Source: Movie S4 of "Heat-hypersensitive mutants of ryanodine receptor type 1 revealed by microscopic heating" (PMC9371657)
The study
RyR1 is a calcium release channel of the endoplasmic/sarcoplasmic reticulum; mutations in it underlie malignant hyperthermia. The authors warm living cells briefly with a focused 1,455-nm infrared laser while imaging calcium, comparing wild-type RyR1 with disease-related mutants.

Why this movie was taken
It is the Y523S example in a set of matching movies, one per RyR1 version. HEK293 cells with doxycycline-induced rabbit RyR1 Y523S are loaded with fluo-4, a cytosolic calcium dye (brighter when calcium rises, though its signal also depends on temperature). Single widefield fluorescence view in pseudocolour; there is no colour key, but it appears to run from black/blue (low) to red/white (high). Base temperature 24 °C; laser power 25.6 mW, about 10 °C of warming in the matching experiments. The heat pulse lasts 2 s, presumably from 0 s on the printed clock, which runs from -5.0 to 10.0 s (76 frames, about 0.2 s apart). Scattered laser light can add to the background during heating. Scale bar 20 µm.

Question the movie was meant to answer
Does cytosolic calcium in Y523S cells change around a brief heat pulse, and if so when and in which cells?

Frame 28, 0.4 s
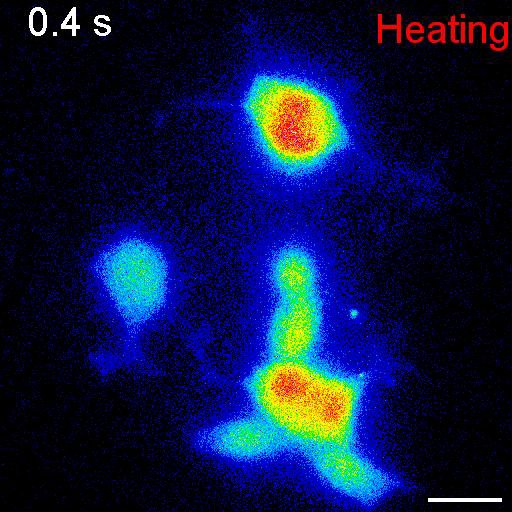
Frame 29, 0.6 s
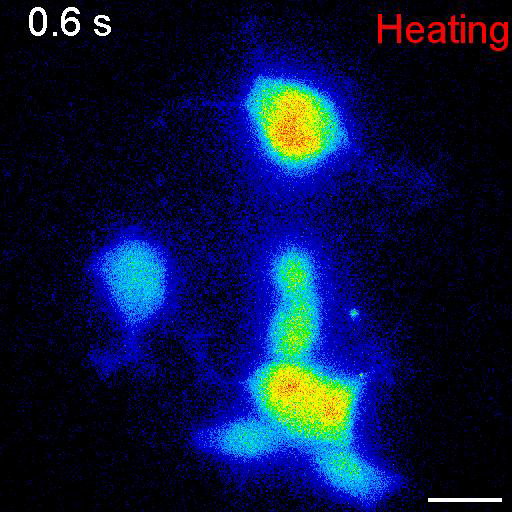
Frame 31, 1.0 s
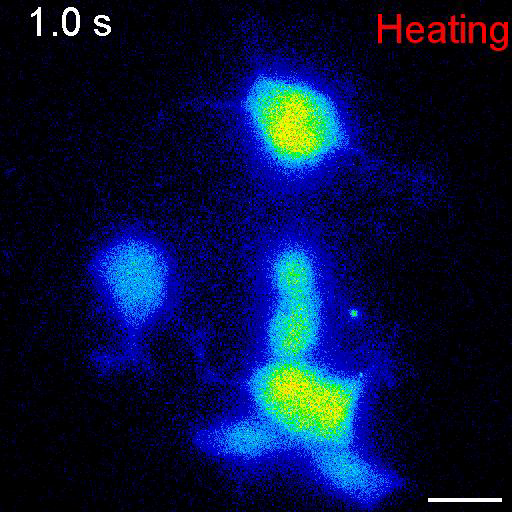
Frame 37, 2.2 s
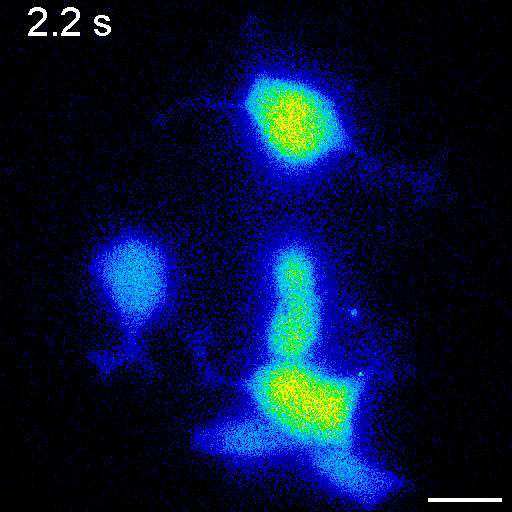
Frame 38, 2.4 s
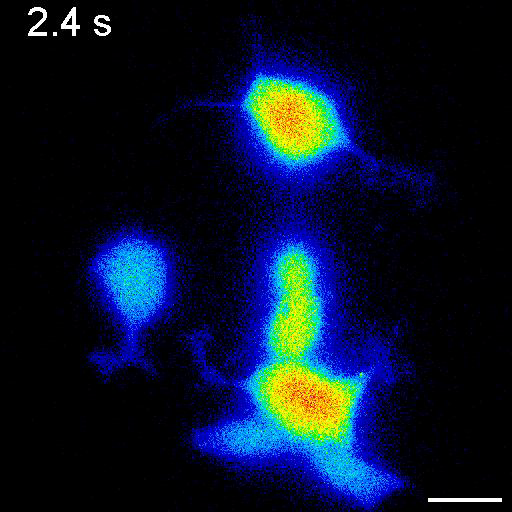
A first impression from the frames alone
The overshoot is hard to pay for if heating only moves cytosolic calcium into an empty store. Seen: signal falls to about 40 to 60% of its start for under two seconds, then stays roughly 10 to 40% above the start for several seconds. Inference: returning only the calcium taken up in the pulse would restore the baseline, not exceed it. The extra must come from a store that was not empty, from calcium that entered the cell (low cytosolic calcium slows export while influx continues, and warmed SERCA can trap it), from store-operated entry afterwards, or from pumps left weaker than before. The notes' refill-and-release account does not settle this balance.

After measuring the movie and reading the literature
After-heat calcium overshoot real; its source untested
After a two-second heat pulse, calcium signal in all eight measured regions of these mutant cells rose about a fifth above its start, as the paper already plots; the tests that would show where the extra calcium comes from were made only in other cell types.

The observation holds in 8 of 8 cell-core regions of this one movie, some sharing a cell. Fluo-4 falls as heating starts, recovers when it stops, recrosses its start by 2.8-3.6 s and stays above it to 10 s. The median was 0.55 in the dip, 1.18 at peak and 1.18 at the end, against 1-2% noise. Bright cells saturate, which understates their overshoot. The display probably exaggerates the dip: the paper's mean trace reads about 0.70, 1.15 and 1.07. Q156K shows a slower version in 7 of 9 regions; R164C ends above start in 0 of 26 and WT has no uniform pattern.

The tests needed to name the source, calcium-free medium and store depletion in Y523S at 24 C, are not in the paper or the movies. Cause is therefore inferred.

The first reader's logic is partly right. A closed two-pool model in which warming only speeds SERCA returned to exactly baseline at all three store sizes. An overshoot needs a lasting change in leak or pumps, or calcium from outside. But "hard to pay for" is too strong: allowing for fluo-4's temperature dependence, the excess is about 10-43 nM, a third of what was removed, and the Y523S store is about 5% of WT, not zero. By a rough estimate that store could pay.

The paper ran much of the proposed check in other cells: bursts persist without outside calcium and vanish with thapsigargin in R164C, WT and uninduced cells at 36 C. For Y523S itself, ER loss was about 0.05, barely above the thapsigargin-treated control of 0.04, and caffeine released almost nothing. These count against a plain store account.

I put net ER release with a lasting shift in leak at about 45%, calcium gained from outside during the pulse at 30%, and later entry or weaker pumps at 20%. The model does not separate them: a decaying leak gave 1.19-1.42 at peak and 1.05-1.10 at 18 s, while one entry setting gave 1.16 and 1.06. The movie's plateau barely decays, and some 13 C cells climb to 20 s, which also counts against a brief release. Overshoot did not track dip size (r = -0.07, n = 8).

The event is plotted in the source paper (Fig. 2C, D), and PMC4482644 already showed tiny caffeine responses in this mutant. The raw Y523S panel, Fig. S2A, was not viewed. What remains is an ordinary but useful question: does the Y523S overshoot at 24 C survive calcium-free medium?

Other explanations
Outside calcium gained during the pulse, because export slows while entry continues and warmed SERCA holds it: about 30%. For: depleted stores may chronically raise entry (suggested for RyR1-mutant HEK cells in PMC4482644). One setting (store 300, export 0.3 per s, entry and export both warmed 2x) gave a peak of 1.16 and 1.06 at 18 s, as near to the paper's 1.15 and 1.07 as the leak model. Fast export (1 per s) gave up to 1.56. Against: the largest store, or export of 0.05 per s, gave only 1.00-1.06; warming export without entry shrank it; Ca-free medium did not significantly reduce peak size in 3 of 3 other cell types, none of them Y523S. Rate constants are assumed, so the model cannot choose between these.

Store-operated entry or weaker pumps after the pulse, holding the plateau: about 20%. For: the plateau hardly declines in this movie and some 13 C cells keep rising. Against: the rise within about 1 s of recooling needs a fast source; in R164C the late signal in Ca-free medium is not lower than untreated. Untested in Y523S.

Mitochondria or buffers: under 5%, untested. Dye temperature or display artefact for the overshoot: under 2%, because it outlasts the pulse by 8 s while the paper reports temperature returning at switch-off. The dip size is affected by both.

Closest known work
PMC9371657 (opened, source paper) is the nearest: same cells, same overshoot plotted, source tested in other RyR1 versions. Different: no calcium balance and no Ca-free or thapsigargin test in Y523S. PMC4482644 (opened, excerpts): Y523S in HEK293 has very small caffeine transients; mutants other than C36R and R615C rest at 50-90 nM; it suggests store-operated entry may raise resting calcium. No heat pulse. Recooling bursts in HeLa and WI-38 (refs 21 and 11 of the source) were not found in searches 35 and 36 and were not opened. What is left as new is only the open question about the source in Y523S, not the event.

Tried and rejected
Dip against overshoot across regions: r = -0.07 (n = 8), so overshoot does not scale with uptake here; this favours neither account and is weakened by shared cells and saturation. Distance from heat spot against overshoot: r = 0.02. Start brightness against overshoot: r = -0.73, at least partly because 3 of the 8 regions lie in saturating cells. Fig. S7: small dips at 1-3 C mostly lack a visible overshoot, but the traces are too crowded to count. Two-pool model: rate constants assumed, so it shows what is possible only; both leak and entry versions can match the paper's mean. My first version gave the excess as 14-43 nM and said entry worked only with a very small store; the output says 10-43 nM and also allows larger stores with fast exchange. Muscle movies not opened (different cells and dye).

